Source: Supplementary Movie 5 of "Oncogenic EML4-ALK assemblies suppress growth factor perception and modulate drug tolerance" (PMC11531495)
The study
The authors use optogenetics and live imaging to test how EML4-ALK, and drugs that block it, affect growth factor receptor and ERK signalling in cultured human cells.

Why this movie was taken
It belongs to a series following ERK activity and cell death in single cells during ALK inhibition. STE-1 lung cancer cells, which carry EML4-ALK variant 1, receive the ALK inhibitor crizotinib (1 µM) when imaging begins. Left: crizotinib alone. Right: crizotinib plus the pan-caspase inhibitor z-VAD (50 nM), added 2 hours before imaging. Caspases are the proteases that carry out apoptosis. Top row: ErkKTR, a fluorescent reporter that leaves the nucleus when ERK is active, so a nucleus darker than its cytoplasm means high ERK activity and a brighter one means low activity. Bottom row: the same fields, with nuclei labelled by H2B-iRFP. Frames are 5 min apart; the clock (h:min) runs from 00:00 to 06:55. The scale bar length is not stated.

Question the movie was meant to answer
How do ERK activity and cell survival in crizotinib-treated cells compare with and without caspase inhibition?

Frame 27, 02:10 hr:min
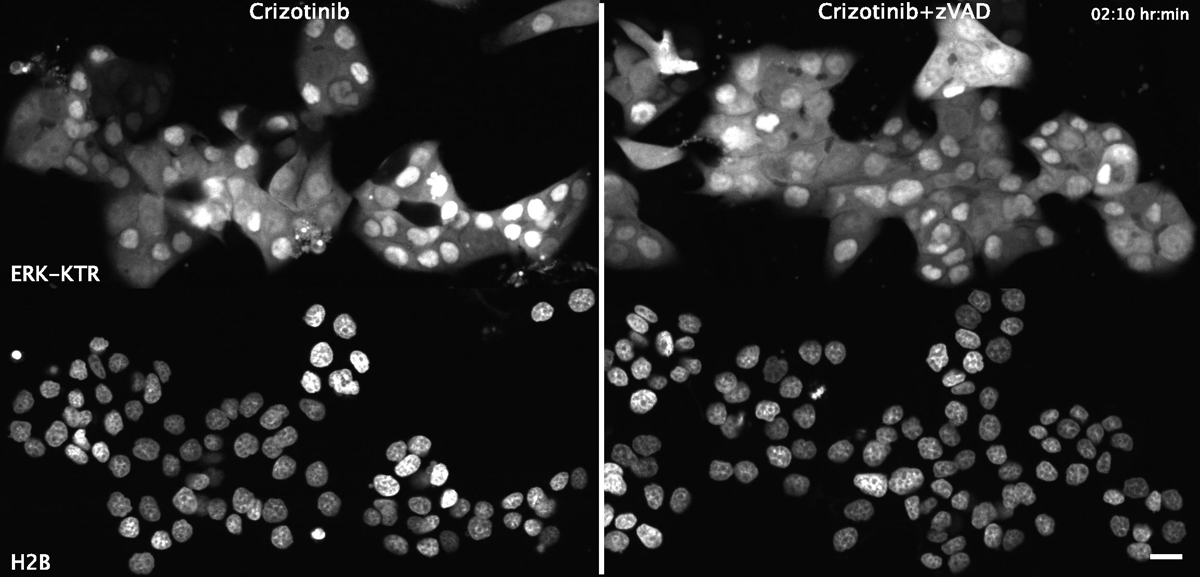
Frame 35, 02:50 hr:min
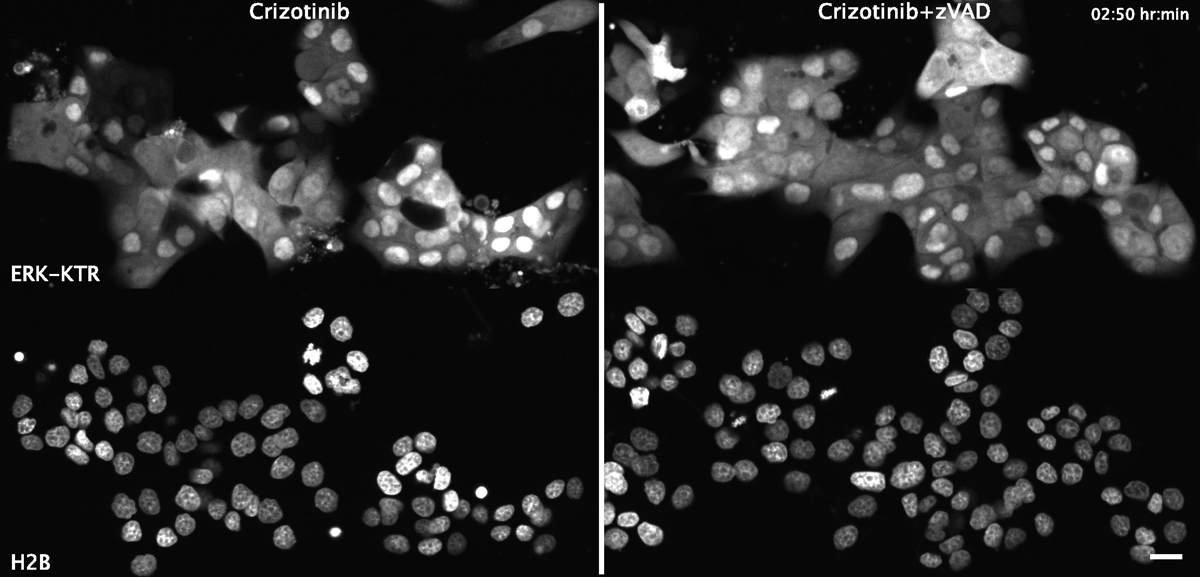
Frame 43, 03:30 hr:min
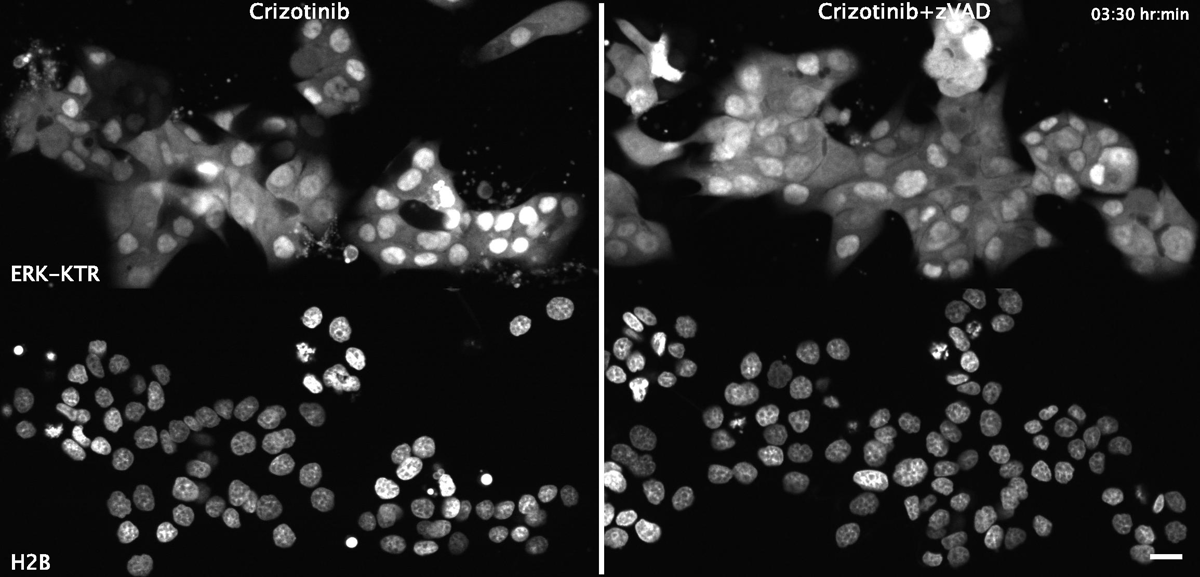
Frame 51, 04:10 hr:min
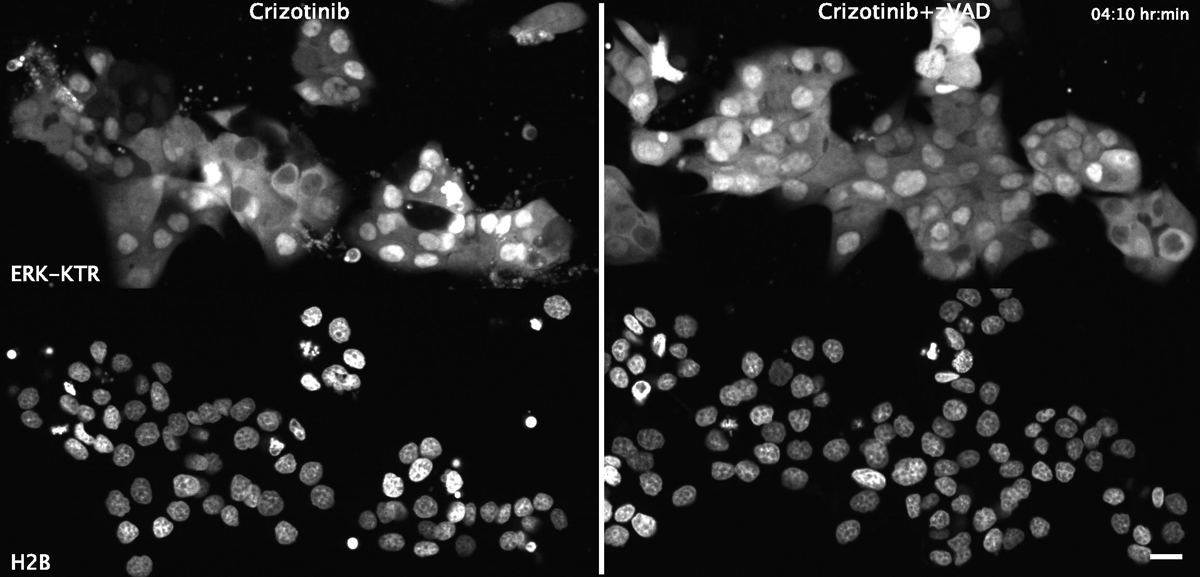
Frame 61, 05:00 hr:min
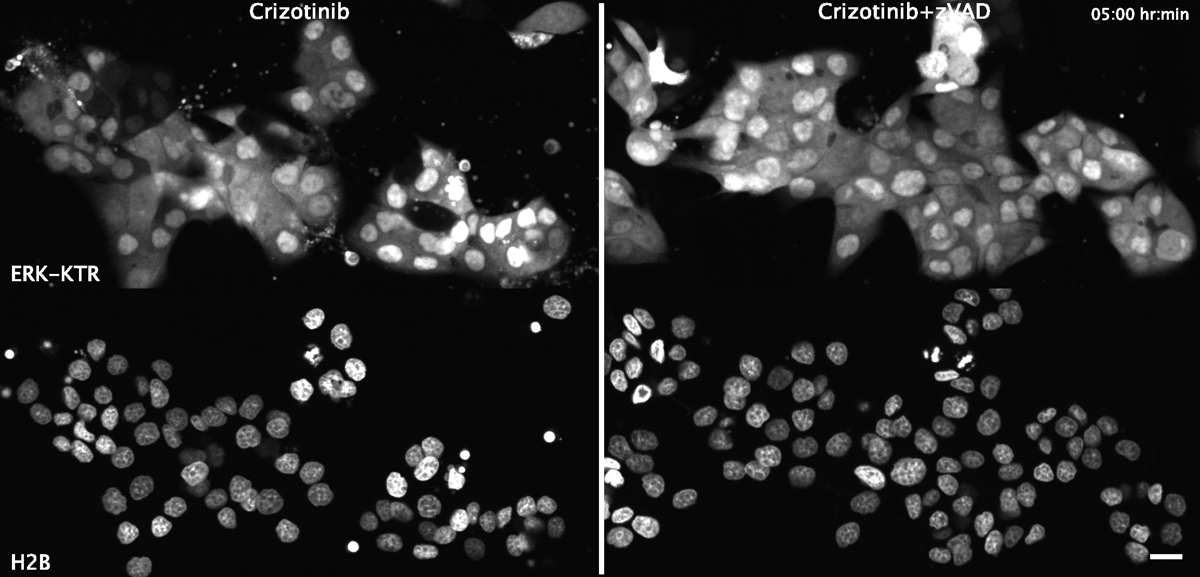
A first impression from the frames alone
ERK pulse coincides with rounding of mitotic cells, suggesting a mechanical trigger. Seen: the strongly expressing upper cells go from flat to rounded by about 03:20 as two of their nuclei condense, and nuclei below them empty of ErkKTR at 03:20. No death is visible in those rounding cells at that time. Known: stretch can activate ERK through EGFR in epithelial sheets. Inference: pulling by rounding cells may start a pulse without caspases. A plate-bearing cell dying in the upper-left group at 03:05-03:25 is a competing source.

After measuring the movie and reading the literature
ERK pulse beside rounding cells, probably coincidence
A real wave of ERK activity starts beside two cancer cells that have just rounded up to divide, but near twelve other cells entering division in the same movie only 4 of 87 neighbours pulsed, no more than chance, so rounding by itself is probably not the trigger.

Not tested, and not testable here: whether this wave needs EGFR, ligand shedding or myosin. The movie gives timing only.

Crizotinib removes the tonic ERK signal of EML4-ALK and leaves STE-1 cells responsive to paracrine EGFR ligands, so short ERK pulses appear in clusters. The first reader noticed one in the z-VAD field that coincides with two cells rounding for mitosis, and proposed that their pulling started it.

The coincidence is real, in one event. Two nuclei of the bright upper group condense at frames 37-39 and look mitotic from frame 40. The group's footprint falls from about 4,980 to 3,558 pixels by frame 44. The nearest sheet nuclei empty of ErkKTR at frame 41, others at 42-44. The six responders tested do not condense, so the CDK1 effect on the reporter does not explain them.

The named competitor was misread. The plate-bearing cell at upper left is dividing: anaphase at frame 38, blebbing, then two daughter nuclei. Its neighbours pulse at 40-42, but the 11 nuclei between it and the sheet stay below threshold.

Fourteen mitotic entries from both fields were aligned to pulses in neighbours within 60 px. Overall 10 of 99 neighbours pulsed, as expected by chance. Without the two cells that prompted the idea it is 4 of 87, against 7.8% at random times. The same measure near ten dying or condensing cells gives 29 of 80, against 11-16% by chance; only two of those ten were checked frame by frame. Rounding is thus not a trigger of comparable strength. Against this reading, the index pair alone gives 6 of 12 (p=0.002, chosen after the fact), and a longer window gives 22% against 16% for the other entries (p=0.15), so a weak or late effect remains possible.

A narrower version survives: this retraction was the largest of 13 sites measured. Yet only one of five responding sheet nuclei shows notable local expansion, and pulses in general come with slight compression. Retraction and the first pulse share a frame, so their order is unknown. Ligand from a cell committed to death under z-VAD is also possible.

The paper reports these pulses, their spread, their EGFR and MMP dependence and their persistence under z-VAD, but neighbours of mitotic cells were not found there; the supplementary image was not viewable. Similar radial waves are known in mouse skin. Searches found no report of rounding as trigger. Verdict: a real pulse of a known kind, probably chance alignment.

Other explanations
1. Rounding alone is a general mechanical trigger: 5%. Against: 4/87 neighbours at 12 other entries, no excess; the longer window leaves a weak effect open.
2. An unusually large retraction, not mitosis itself, starts a pulse by stretch or ligand release: 18%. For: footprint within 55 px fell 0.824 to 0.646, largest of 13 sites (next 0.679 to 0.607, with 0/9 neighbours pulsing), and pulses follow within 0-2 frames. Against: notable local expansion in 1 of 5 responding sheet nuclei (28: +0.067, 93rd percentile of its own times); 19, 33, 46, 60 gave +0.003, +0.025, +0.033, 0.000. Shorter windows gave up to +0.09 in 46 and +0.065 in 33 (no null). Across pulses local area change is slightly compressive (median -0.019 against -0.001, p=0.003). Nuclear positions are a coarse gauge; nucleus 19's outline was briefly merged. n=1.
3. Ligand from a bright-group cell committed to death but held by z-VAD: 10%, a form of the paper's model. Against: no sign of death at frames 40-48; no marker.
4. Spread from the lower-sheet pulse of frames 36-39: 4%. Intermediate nuclei 33, 46, 47 fire after, not before, 19 and 28.
5. Spread from the upper-left cell: 3%. It is dividing, and 11 nuclei between (x 235-325) stay below the pulse threshold; two rise partly (0.34 and 0.32 log2).
6. CDK1 effect on ErkKTR: can explain emptied nuclei in cells about to divide (PMC7615346), not in non-dividing neighbours.

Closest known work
PMC11531495 (opened by keyword, nearest): same cells and pulses, death as source; mitosis treated only as a reporter confound in the dividing cell.
PMC4337632 (opened in passages): radial EGFR/MMP-dependent ERK waves in mouse skin, about 1.5 um/min and up to 50 um, frequency correlated with cell division; proposed to promote G2/M progress, not to be started by rounding.
PMC7615346 (opened in passages): ErkKTR responds to CDK1, and ERK is erased before mitosis in the dividing cell; not neighbours.
Abstracts only: PMC10530101 (Piezo1 links stretch to EGFR-ERK), PMC8548211 (EGFR ligands in ERK waves of migrating sheets), PMC9499537 and PMC11308913 (apoptosis-induced ERK waves).
Left as new: only one uncontrolled event of a wave next to a group retraction. No paper showing that rounding triggers neighbour ERK was found, in a limited title/abstract search of an open subset.

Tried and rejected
Thresholds 0.3, 0.5, 0.8 log2 with the short window: 11.6, 5.8, 3.5% near the other 12 entries, below the time null (17.4, 11.5, 8.0%). Longer window 0 to +6: 23.3, 22.1, 16.3% against 23.5, 16.4, 11.6%, not significant (p 0.48, 0.15, 0.16) but not below chance. Radii 45 and 80 px, all 14 entries: 6/64 and 16/146, no excess. Anaphase as trigger: 5/41 over four (space null 11.8%, p=0.44), 2/31 without the upper-left one. Strain at all pulse onsets: no stretch; displacement is larger than at random (3.0 against 1.8 px right, 4.7 against 2.3 left), which fits movement near deaths as well as a mechanical cue. Movie S4, ALKi panel: no nuclear channel, so mitoses could not be scored.

